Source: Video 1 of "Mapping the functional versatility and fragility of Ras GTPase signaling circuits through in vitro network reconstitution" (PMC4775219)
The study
The authors load microscopic Ni-NTA beads with purified human H-Ras, add defined mixtures of regulators (GEFs, which load Ras with GTP, and GAPs, which speed GTP hydrolysis) and a fluorescent effector, and follow effector on the bead surface over time by spinning disk confocal microscopy (20x objective). There are no cells.

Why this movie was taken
It compares wild-type Ras with the oncogenic G12V variant in the same well, in a mixture without any GAP. The activating input is 2 µM RasGRF GEF catalytic domain with GTP. Blue marks the bead carrying wild-type Ras, green the bead carrying G12V Ras; red is the effector, the Ras-binding domain of C-Raf (50 nM), which binds Ras in its GTP-bound state. The movie opens with a title card; on-screen labels name the wild-type bead (upper left) and the G12V bead (lower right). Time steps are 15 min apart; frames may be repeated or held. No scale is given.

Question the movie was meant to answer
Without GAP, how does effector signal on each bead change over time after the input, and does it differ between wild-type and G12V Ras?

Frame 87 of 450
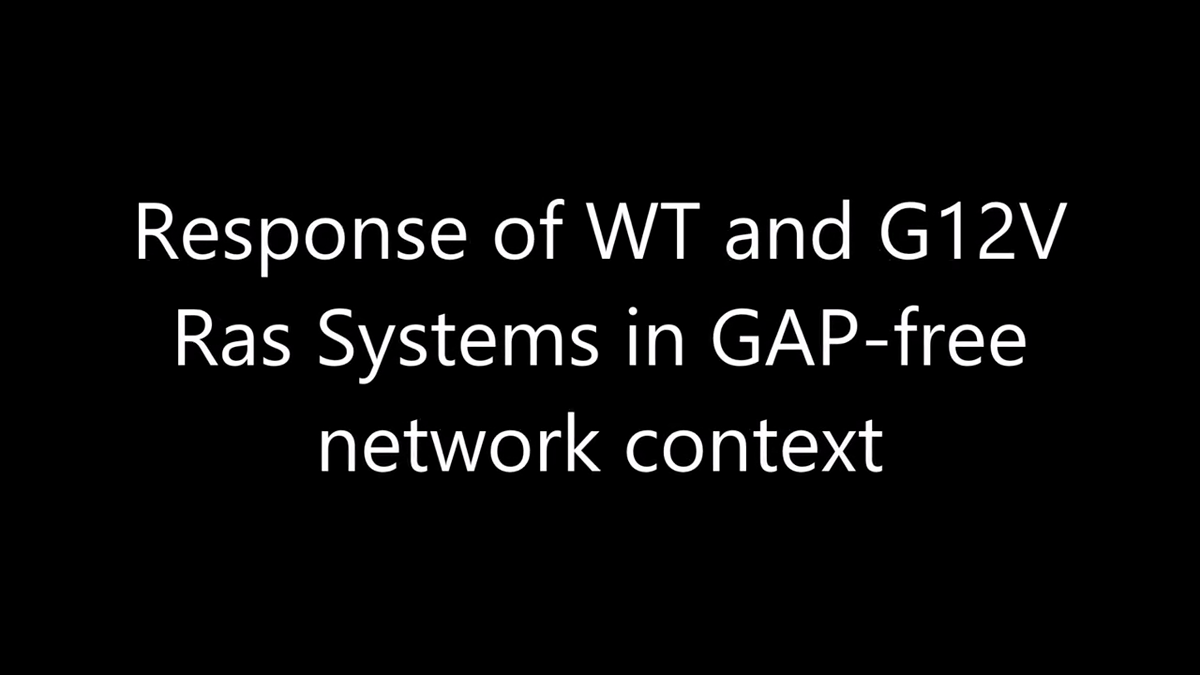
Ras is a switch that is off with GDP bound and on with GTP bound, and this system rebuilds it from purified parts, with wild-type H-Ras on one Ni-NTA bead and G12V H-Ras on another in the same well. The catalytic domain of RasGRF, a GEF, pries GDP out of Ras so that GTP from solution can replace it. GTP reshapes the Ras switch regions, and the C-Raf Ras-binding domain then docks there, so effector gathering on a bead reports active Ras.

In cells, GAPs normally shut Ras off by inserting an arginine finger that greatly speeds its slow intrinsic GTP hydrolysis. From other work, valine at position 12 obstructs that catalysis and also slows intrinsic hydrolysis. Leaving out GAP therefore asks how the two forms differ when only GEF-driven loading and intrinsic hydrolysis set the balance. If GAP resistance is the main distinction, both beads should recruit effector similarly; a gap between them would point to differences in exchange, intrinsic hydrolysis, effector affinity or Ras density.

The state of the switch cannot be read yet: this frame is only the title card, naming the GAP-free comparison. Both Ras populations presumably start mostly GDP-bound, with little effector, but no bead is visible to confirm it.

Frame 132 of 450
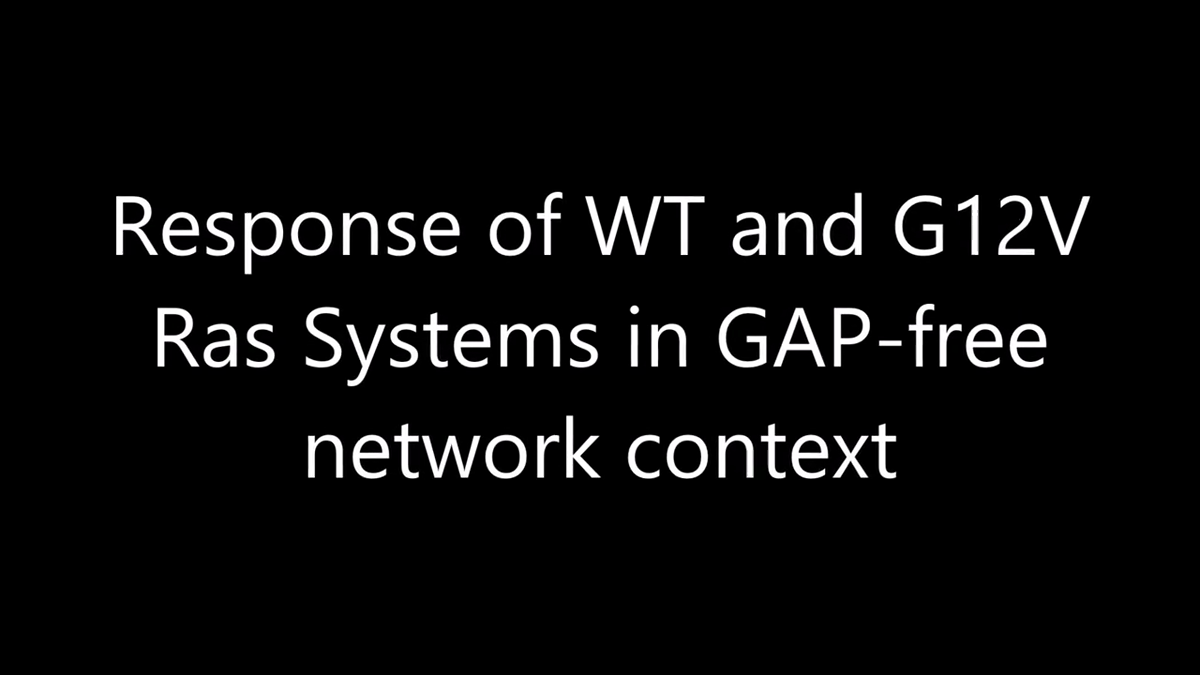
The Ras beads have still not come into view, so this interval says nothing about how far either wild-type or G12V Ras has been loaded with GTP. Only the title card is on screen, and no reaction time can be counted from it.

When the beads appear, the first image will matter as much as the later rise. Effector already on the G12V bead before much exchange has occurred would suggest that some of that Ras carried GTP through purification, which is plausible given its slow hydrolysis. If both beads start bare, then the rise on each should mainly report RasGRF-driven exchange, with the plateau set by how far exchange outpaces intrinsic hydrolysis and by how much Ras and effector are available.

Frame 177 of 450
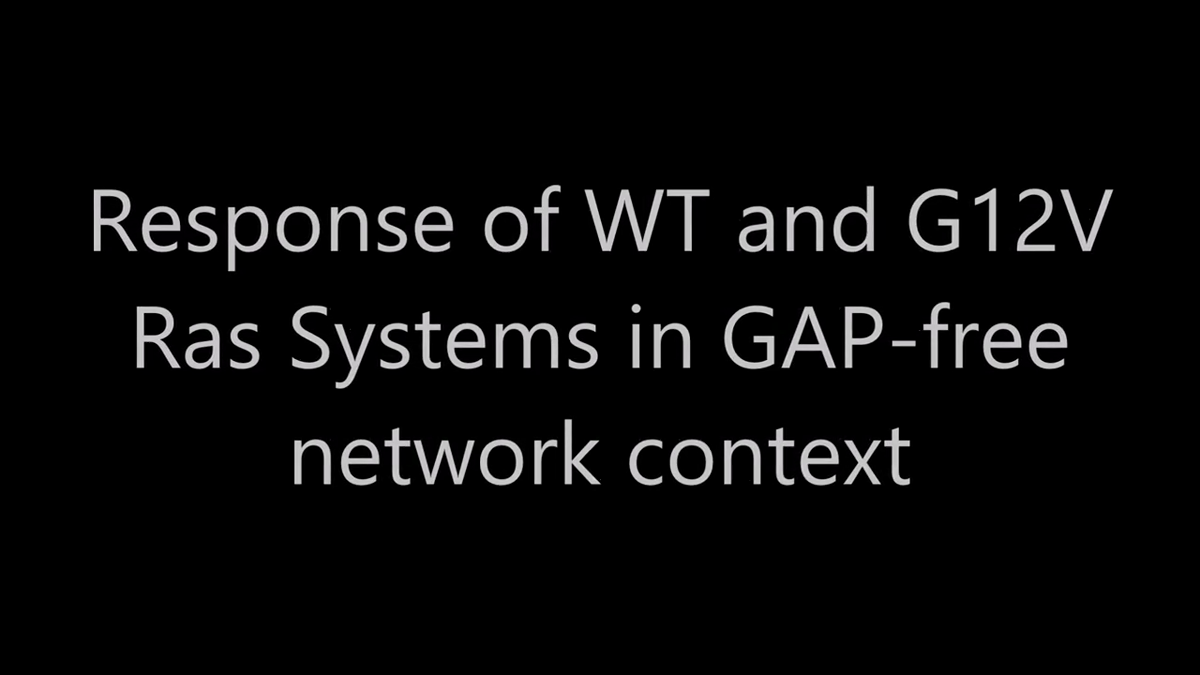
Neither Ras population can be read yet: the title card is only starting to fade and no bead has appeared, so there is still no evidence of GTP loading or effector binding. The fade is editing and says nothing about reaction time.

One further point will help in reading the beads when they come. Both share one solution, so wild-type and G12V Ras meet the same RasGRF, GTP and 50 nM effector, and a difference between them cannot come from unequal input. It would have to lie in the Ras itself or in how much each bead carries. The beads also draw on a common effector pool. If that pool is small relative to the Ras on the beads, which is a guess here, effector captured by one bead could limit what the other gains, and a plateau might then reflect effector supply instead of complete GTP loading.

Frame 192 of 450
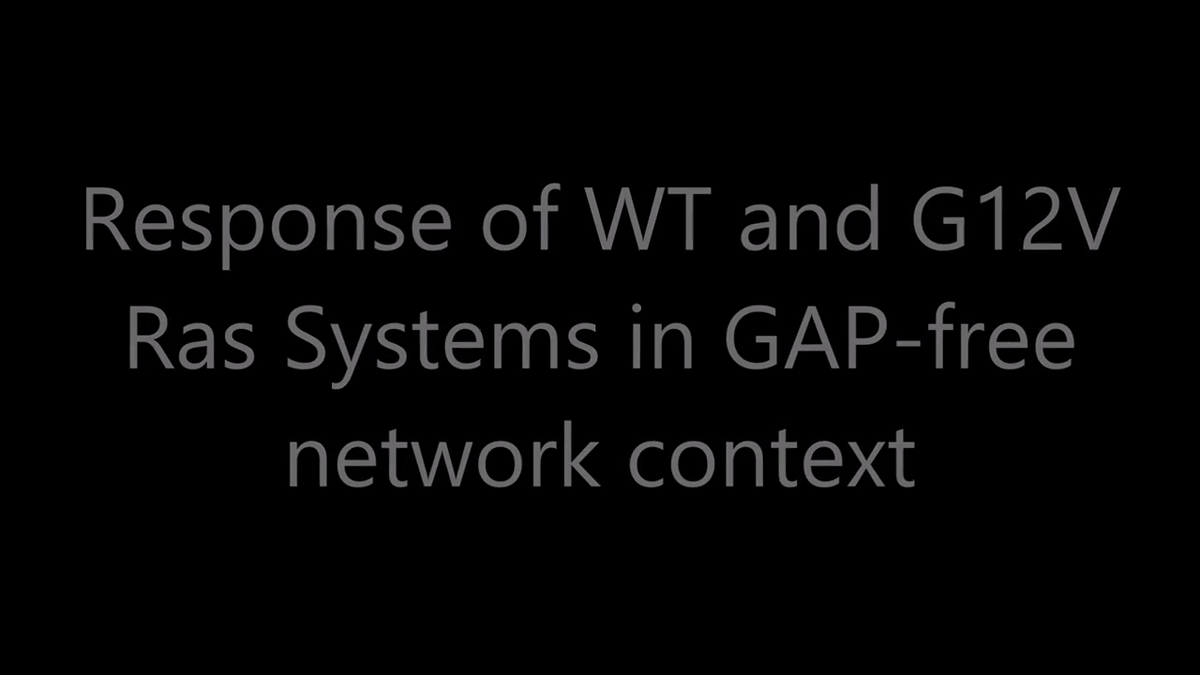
Neither wild-type nor G12V Ras has come into view. The title card is still fading over an empty field, so this interval adds no evidence about GTP loading or effector binding, and the reaction clock has not visibly started.

One point about timing is worth having ready. The images are 15 minutes apart, while 2 µM of a GEF catalytic domain could probably exchange much of the accessible Ras within minutes to tens of minutes. Intrinsic hydrolysis by wild-type Ras is known from other work to be slow, also on the scale of tens of minutes or longer. The movie may therefore catch loading in only a few steps, and the later images would then mostly show the balance between reloading and hydrolysis. If wild-type Ras is reloaded much faster than it hydrolyses GTP, it should stay nearly as active as G12V even though it keeps cycling.

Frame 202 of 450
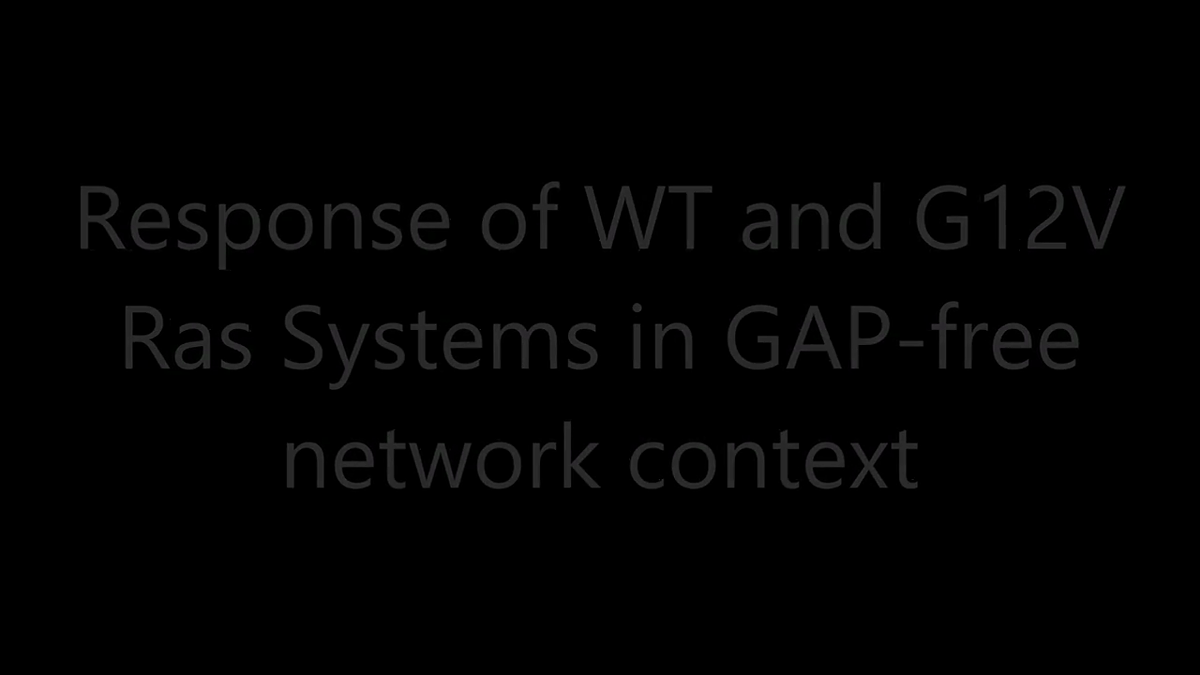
Neither wild-type nor G12V Ras can be assessed yet: the title card has almost faded out, no bead or effector signal has appeared, and so nothing can be said about GTP loading.

One point about the reporter will matter once the beads appear. The Raf Ras-binding domain binds Ras-GTP reversibly, with a dissociation constant measured elsewhere at tens of nanomolar, close to the 50 nM used here. Effector signal should therefore follow the amount of Ras-GTP in both directions, falling if hydrolysis overtakes reloading. At that concentration, however, even fully loaded Ras would probably be only partly occupied, so bead brightness would give relative activity and not the fraction of Ras that is active.

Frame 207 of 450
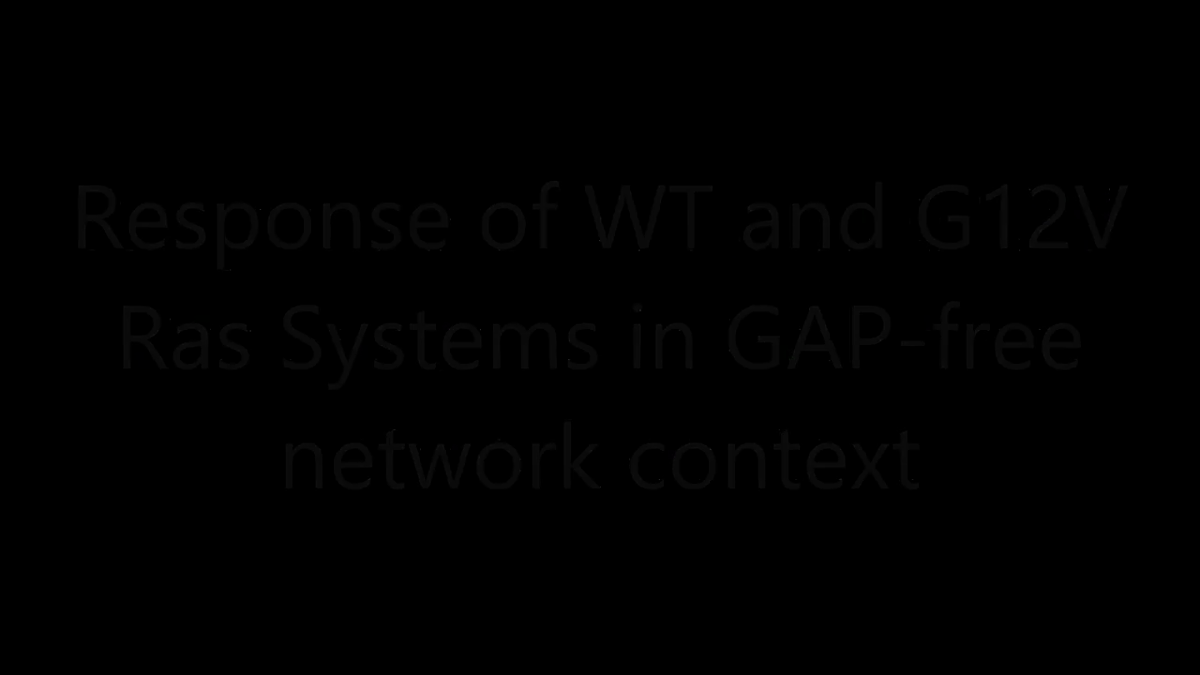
Wild-type and G12V Ras are still out of view: the title card has faded almost to nothing, with no bead or effector signal behind it. This interval therefore gives no evidence of GTP loading on either bead, and the reaction clock has still not visibly started.

One property of the input bears on any later plateau. A GEF such as RasGRF speeds nucleotide release without choosing which nucleotide goes back in, so Ras becomes active because GTP outnumbers GDP in solution. Wild-type Ras that hydrolyses its GTP should simply be reloaded while that excess lasts. A late fall in effector on both beads could mean that GTP was running down, though bleaching or loss of Ras from the beads could look similar. A fall on the wild-type bead alone would point more toward its own hydrolysis.

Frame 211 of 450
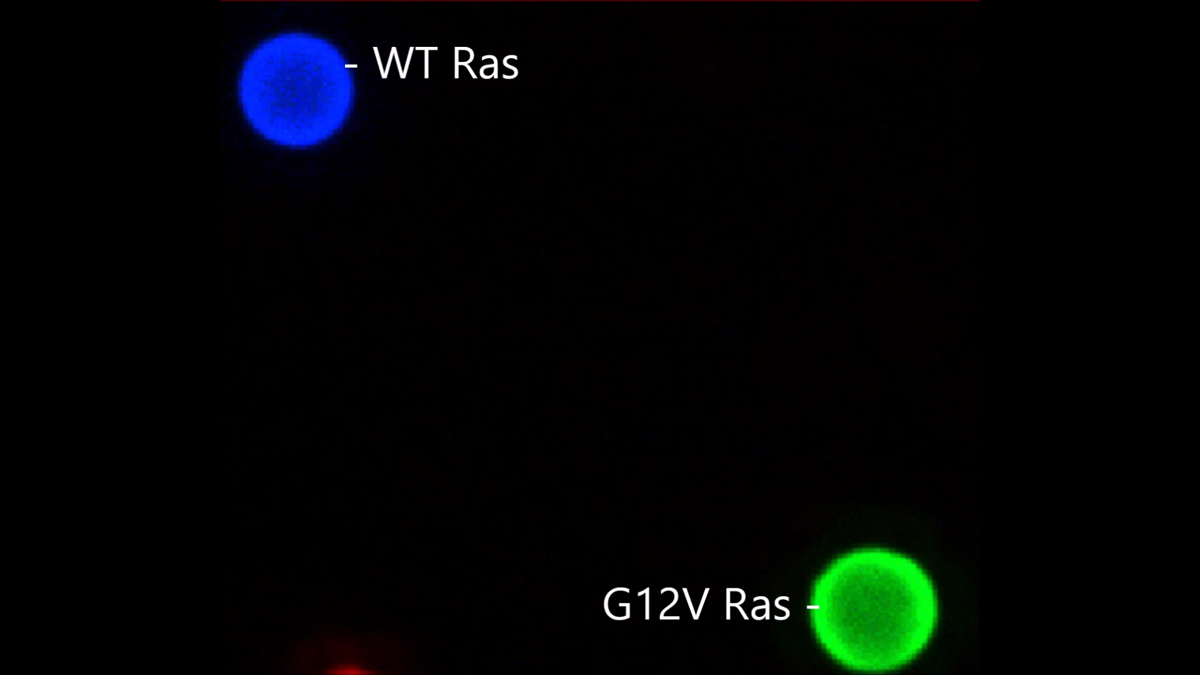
Wild-type and G12V Ras both start in the off state, as far as this first image can show. Each bead displays only its own identity marker, strongest at the rim, with no visible effector mixed in, so little Raf Ras-binding domain has docked on either. That fits Ras that is mostly GDP-bound, with switch regions not yet shaped to hold the effector, either before RasGRF was added or before much exchange occurred; the frame does not say which.

The bare G12V bead argues against a large pool of GTP carried through purification, a possibility raised earlier, although a faint effector signal could be hidden beneath the bright marker. A later rise should therefore mainly report GEF-driven loading.

Effector signal is already bright on an unlabelled object cut off at the lower edge. This shows that effector can be detected here, but the object could be another bead with active Ras or a protein aggregate, and it belongs to neither labelled population.

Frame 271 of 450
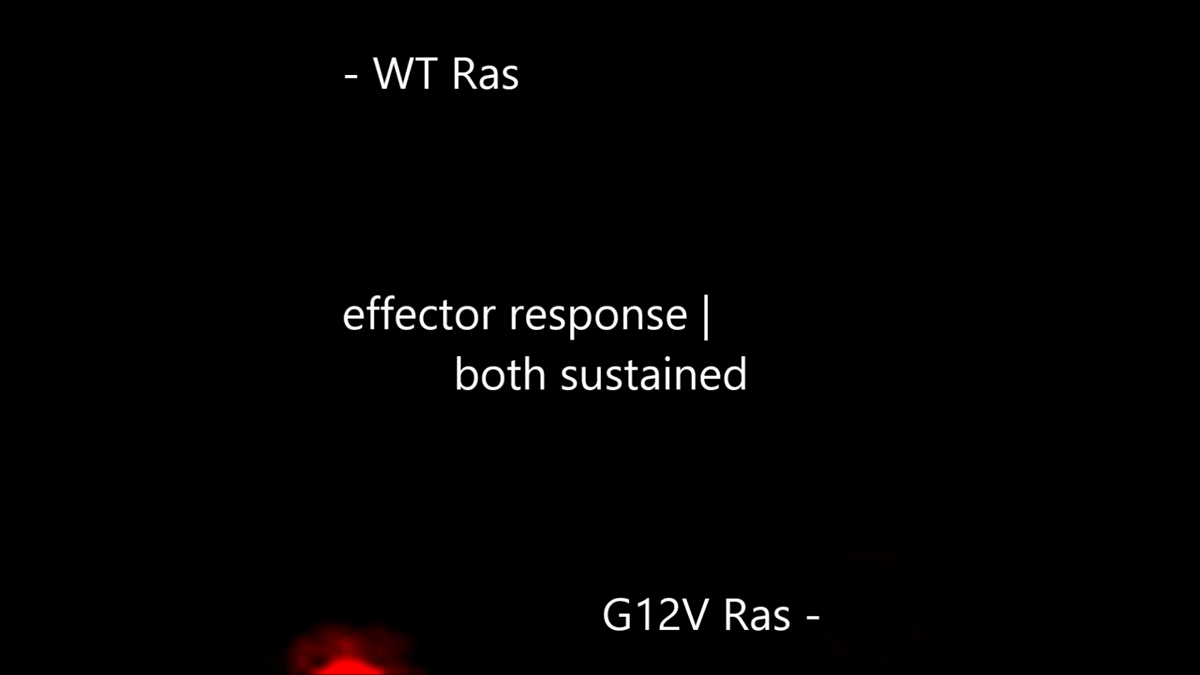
Both Ras populations are still essentially off. With the identity markers no longer displayed, which is a channel change and not loss of Ras, the effector can be seen alone: none is visible where the wild-type bead sits, and only a barely detectable trace follows the G12V bead's rim. Most Ras on both therefore probably still holds GDP, either before RasGRF was added or before much exchange.

This removes the worry that the markers hid a strong effector signal, but my earlier description of the G12V bead as bare needs softening. Its trace could be a small GTP-bound pool preserved by slow hydrolysis, or marker bleed-through or nonspecific binding; it is too weak to choose.

The caption "both sustained" is the authors' conclusion, and no response is visible yet. The bright object at the lower edge looks irregular and mottled, without a bead's smooth rim, so an effector-containing aggregate now seems likelier than active Ras on a bead.

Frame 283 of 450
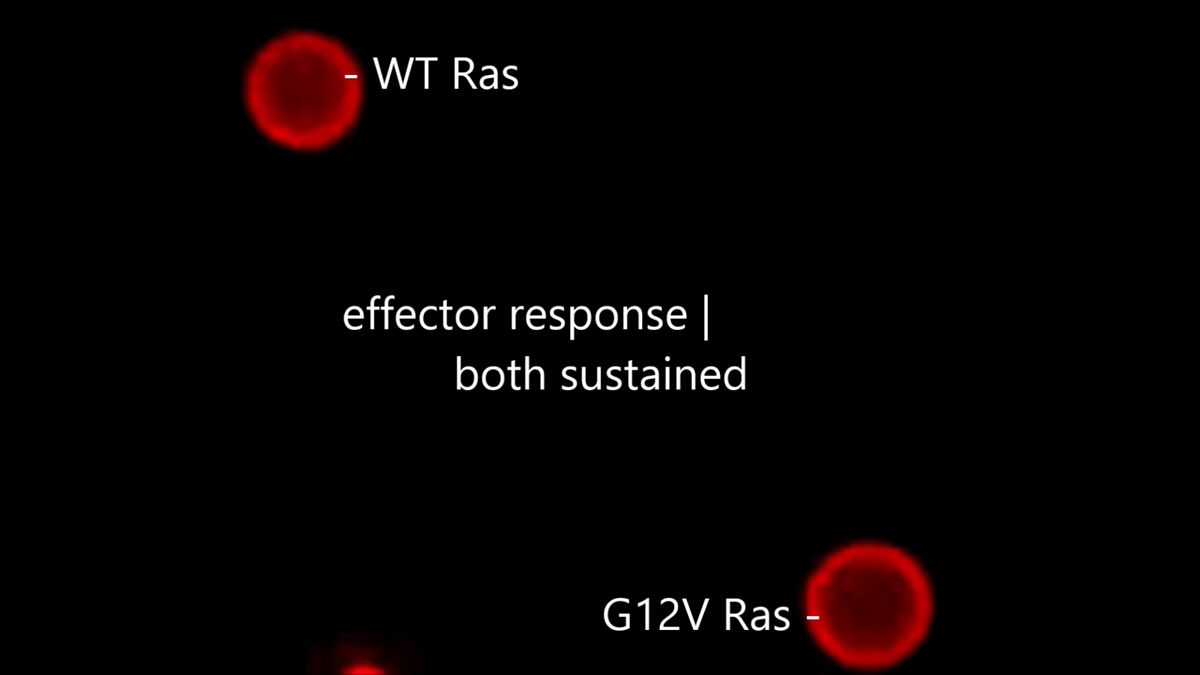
Both Ras populations have switched on. RasGRF is presumably replacing GDP with GTP on each bead, and the Raf Ras-binding domain is docking on the Ras-GTP that results. Effector forms a dim coat on both beads 15 minutes after the first effector image and brightens to a strong rim by 30 minutes, as expected for Ras held mainly at the surface; the weaker interior signal could be effector inside a porous bead or out-of-focus light. The bright object at the lower edge loses most of its signal meanwhile, which argues against a general increase in detection.

G12V Ras is slightly ahead at first: its rim is about a quarter brighter than the wild-type rim at 15 minutes, and wild-type Ras has caught up by 30 minutes. A small preloaded GTP pool, suggested by G12V's faint initial trace, could give that lead, but so could a difference in Ras density or bead position, and there is only one bead of each type. Intrinsic hydrolysis on the wild-type bead seems too slow to offset loading at this stage. The rise suggests loading over tens of minutes, though effector delivery to dense Ras may also limit it. Whether activity lasts is still open.

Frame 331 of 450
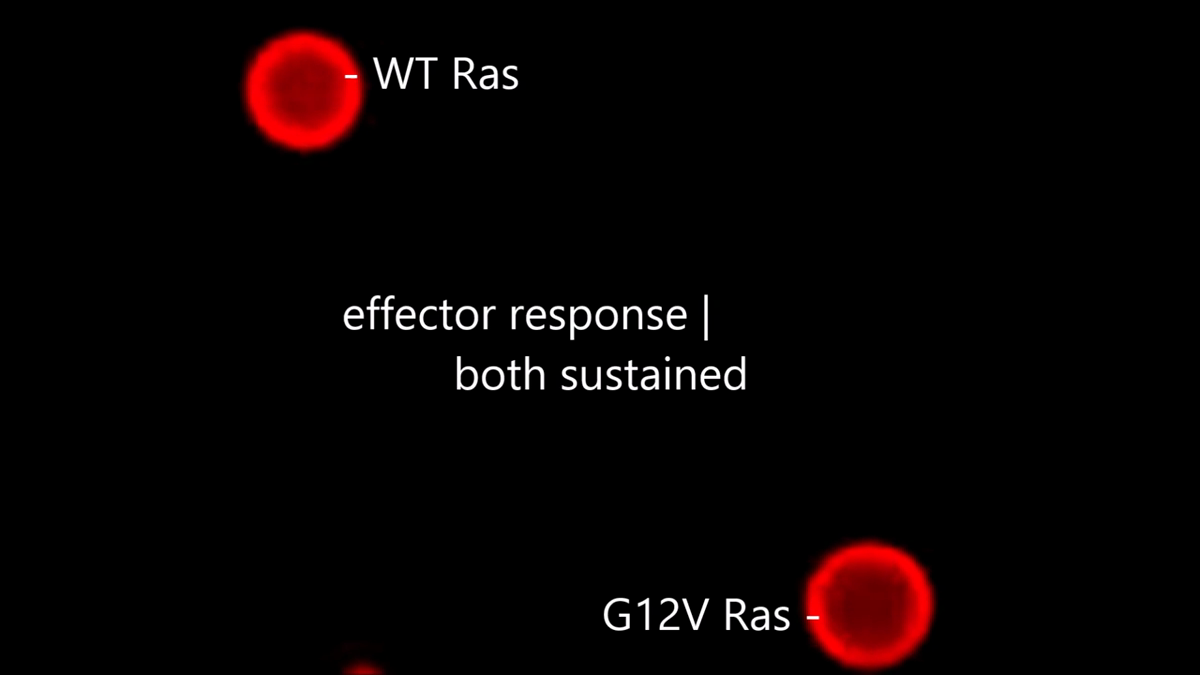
Both Ras populations climb further and then settle into a high, steady active state. Effector builds on each rim through the first half of the interval and then changes little, as expected once RasGRF reloading balances any GTP loss and the Raf Ras-binding domain reaches binding equilibrium. The rims look close to display saturation, which could hide a slow rise or small dip, but the dimmer bead interiors also level off, supporting a real plateau. Exhaustion of the shared effector pool could produce the same levelling.

Wild-type Ras holds its effector as well as G12V does; its rim is even slightly thicker and brighter, perhaps because that bead carries more Ras. Its intrinsic hydrolysis therefore makes no visible dent while GEF and GTP are present. Wild-type Ras probably stays active by being reloaded, whereas G12V hydrolyses less, so similar brightness need not mean similar turnover. This is the first evidence of persistence, though a later decline remains possible.

